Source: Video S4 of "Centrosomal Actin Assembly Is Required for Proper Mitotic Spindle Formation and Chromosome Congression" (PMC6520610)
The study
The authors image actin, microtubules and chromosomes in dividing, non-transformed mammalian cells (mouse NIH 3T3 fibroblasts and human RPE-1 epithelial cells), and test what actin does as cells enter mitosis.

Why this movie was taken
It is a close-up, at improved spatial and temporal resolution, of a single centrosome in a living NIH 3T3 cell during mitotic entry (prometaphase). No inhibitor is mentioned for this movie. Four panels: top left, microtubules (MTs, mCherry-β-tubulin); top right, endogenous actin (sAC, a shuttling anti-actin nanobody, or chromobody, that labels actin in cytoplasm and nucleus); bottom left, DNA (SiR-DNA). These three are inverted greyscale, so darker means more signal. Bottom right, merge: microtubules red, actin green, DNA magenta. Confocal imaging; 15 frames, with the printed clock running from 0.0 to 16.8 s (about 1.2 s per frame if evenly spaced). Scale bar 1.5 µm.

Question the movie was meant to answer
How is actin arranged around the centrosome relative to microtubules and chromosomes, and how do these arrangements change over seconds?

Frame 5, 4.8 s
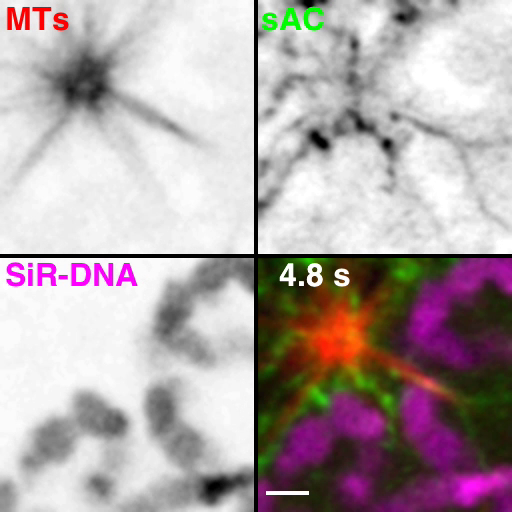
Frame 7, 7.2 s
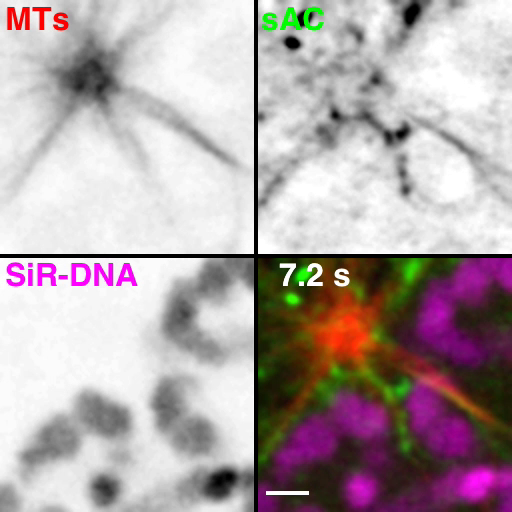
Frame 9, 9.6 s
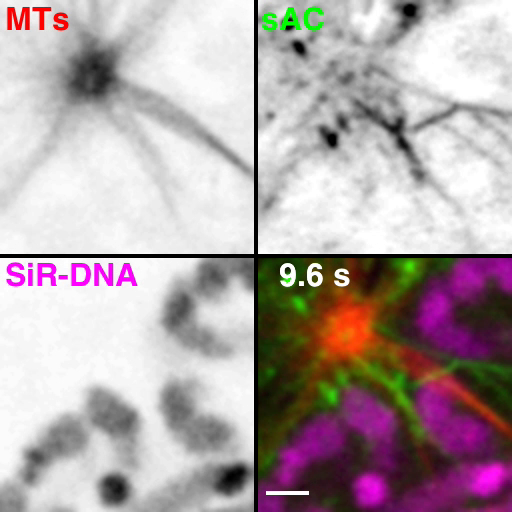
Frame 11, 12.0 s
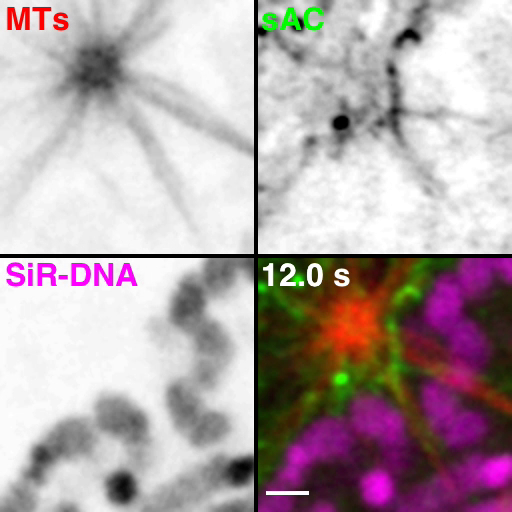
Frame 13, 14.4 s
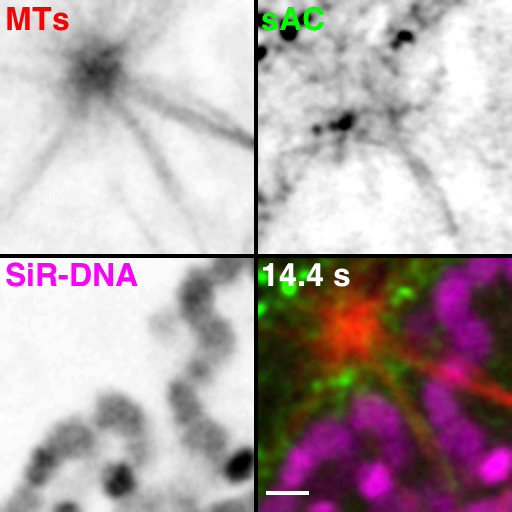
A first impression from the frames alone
Main bundle splays near the pole, pinches and bends near the actin crossing, then straightens as the crossing cable fades. At 9.6-10.8 s the bundle is open as two strands near the pole. The strands converge close to where the strong oblique actin cable crosses, and the bundle bends more steeply beyond that point. The bend is weaker at 10.8 s. By 12.0 s the bundle is straighter and shallower, and the strong, kinked actin cable has become a thin, straight strand. The notes record the split and the actin bend separately but not their shared position or their joint relaxation. Established: crosslinkers and motors can couple the two polymers, and laterally loaded microtubules bend. Inference: a tensioned actin cable could be pinching or deflecting the bundle, which would make the contact mechanical. Main confound: the focus change near 12.0 s could swap one bundle for another. The partial relaxation at 10.8 s precedes that step.

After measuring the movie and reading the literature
Microtubule bundle bends before the actin cable crosses
In one bundle in one cell, microtubules fan out near the centrosome and bend for a few seconds, but the bend peaks before the oblique actin cable appears and the strands meet beyond the crossing, so the movie does not show actin pinching or bending them.

The question is whether an actin cable crossing a young microtubule bundle squeezes or bends it. The decisive tests, a z-stack and a cut of the actin, do not exist here, and there is one bundle, one cell and one crossing lasting two frames.

What is seen. The bundle is broad at the centrosome and narrow farther out; two strands are plain at 10.8 s, while at 9.6 s the base is wide but mostly filled. A strong, kinked actin cable crosses it at 9.6 and 10.8 s and is faint by 12.0 s. The bundle is straighter by then. The descriptive parts hold.

What fails is the link. First, timing: the bundle goes from straight at 4.8 s to bent by about 10° at 7.2 s and 9° at 8.4 s, before the oblique cable exists. During the crossing, one trace gives about 4° and 3°, another about 10°; neither shows the cable adding a bend. Second, place: in both crossing frames the strands become a narrow bundle beyond the crossing, at all 27 settings, by about 1.1 and 1.8 µm, and that point moves outward while the crossing stays put. Allowing one frame of delay between channels, which a scene jump suggests, moves the crossing only 3 px.

The relaxation at 12.0 s is weak evidence either way. New chromatin appears then and the chromosome pattern changes most, so the plane or the chromosomes have shifted.

The best reading is an ordinary growing bundle, overlapped by actin in projection. Tapering also occurs in a neighbouring bundle away from this crossing, though that bundle has its own actin. Curved bundles without a matching cable are visible in Videos S3 and S5, by eye. The cause of the curvature is untested. One other idea survives weakly: actin along the bundle is strongest at 6.0-8.4 s, roughly when the bend is. Against it, actin is alongside at 4.8 s with no bend.

The source paper prints this sequence, reflected, in Figure 2C, marking actin aligned with forming microtubules; it does not discuss bundle shape, nor does Figure 3. In interphase mouse fibroblasts, average microtubule curvature was largely independent of actin (PMC11697242). FAM110A can link spindle actin to microtubules (PMC11260166), so coupling is possible in principle. This movie does not demonstrate it, and cannot exclude a small effect.

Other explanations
1. A tensioned crossing cable pinches or deflects the bundle (first reader). For: overlap in projection in 2 frames; straightening as the cable fades; linkers exist (PMC11260166). Against: the bend precedes the cable, and the pinch is 1.1-1.8 µm beyond it. About 5%.
2. Actin lying along the bundle, not crossing it, curves or bundles it. For: actin signal along the bundle is high at 6.0-8.4 s (85, 93, 127) and lower afterwards (42, 55, 33), roughly with the bend (Figure 2C). Against: actin is also alongside at 4.8 s with no bend; the strongest actin (8.4 s) is not the largest bend; one event; actin may merely follow the bundle. About 10%.
3. Focus change or bundle swap. For: new chromatin and low DNA correlation at frames 10-11. Probably contributes to the 12.0 s straightening (about 50%), but does not explain the bend at 6-8.4 s. As sole explanation about 10%.
4. Non-simultaneous channels. For: the scene jump is later in microtubules. Methods give no channel order. Allowing a one-frame lag moves the crossing by only 3 px, so it does not rescue the shared position.

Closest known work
Nearest: PMC6520610 (source, opened): same centrosome and frames; reports actin aligned with microtubules and branching; no bundle mechanics.
PMC11697242 (opened in passages): in unpolarized interphase mouse fibroblasts, average microtubule curvature differs little with or without intact actin. Similar question; differs in being interphase, fixed and averaged.
PMC11260166 (opened in passages): FAM110A links spindle actin and microtubules in RPE cells and in vitro. A possible linker; no bundle bending in the passages read.
PMC4191959 (opened in passages): ring-like actin around the spindle; different structure and stage.
PMC4495718, PMC9365394, PMC6120957: search abstracts only; structure or curvature of spindle bundles without invoking actin.
Left as new: nothing established; only the weak, untested aligned-actin idea.

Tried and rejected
First polar trace: origin jumped because the centrosome is saturated; frames 1 and 11 gave absurd bends. Replaced by checks.
Two-peak count also caught the lower bundle; not used.
A 9 px sideways slide of the bundle past a still cable between frames 9 and 10 looked like evidence of no coupling; rejected because the scene makes that jump a frame earlier in actin and DNA.
First registration run failed, rerun as a check.
Video S5 width trace lost the bundle near the pole; S5 used by eye only.
Co-moving pinch position was unstable in frames 11-12; not interpreted.

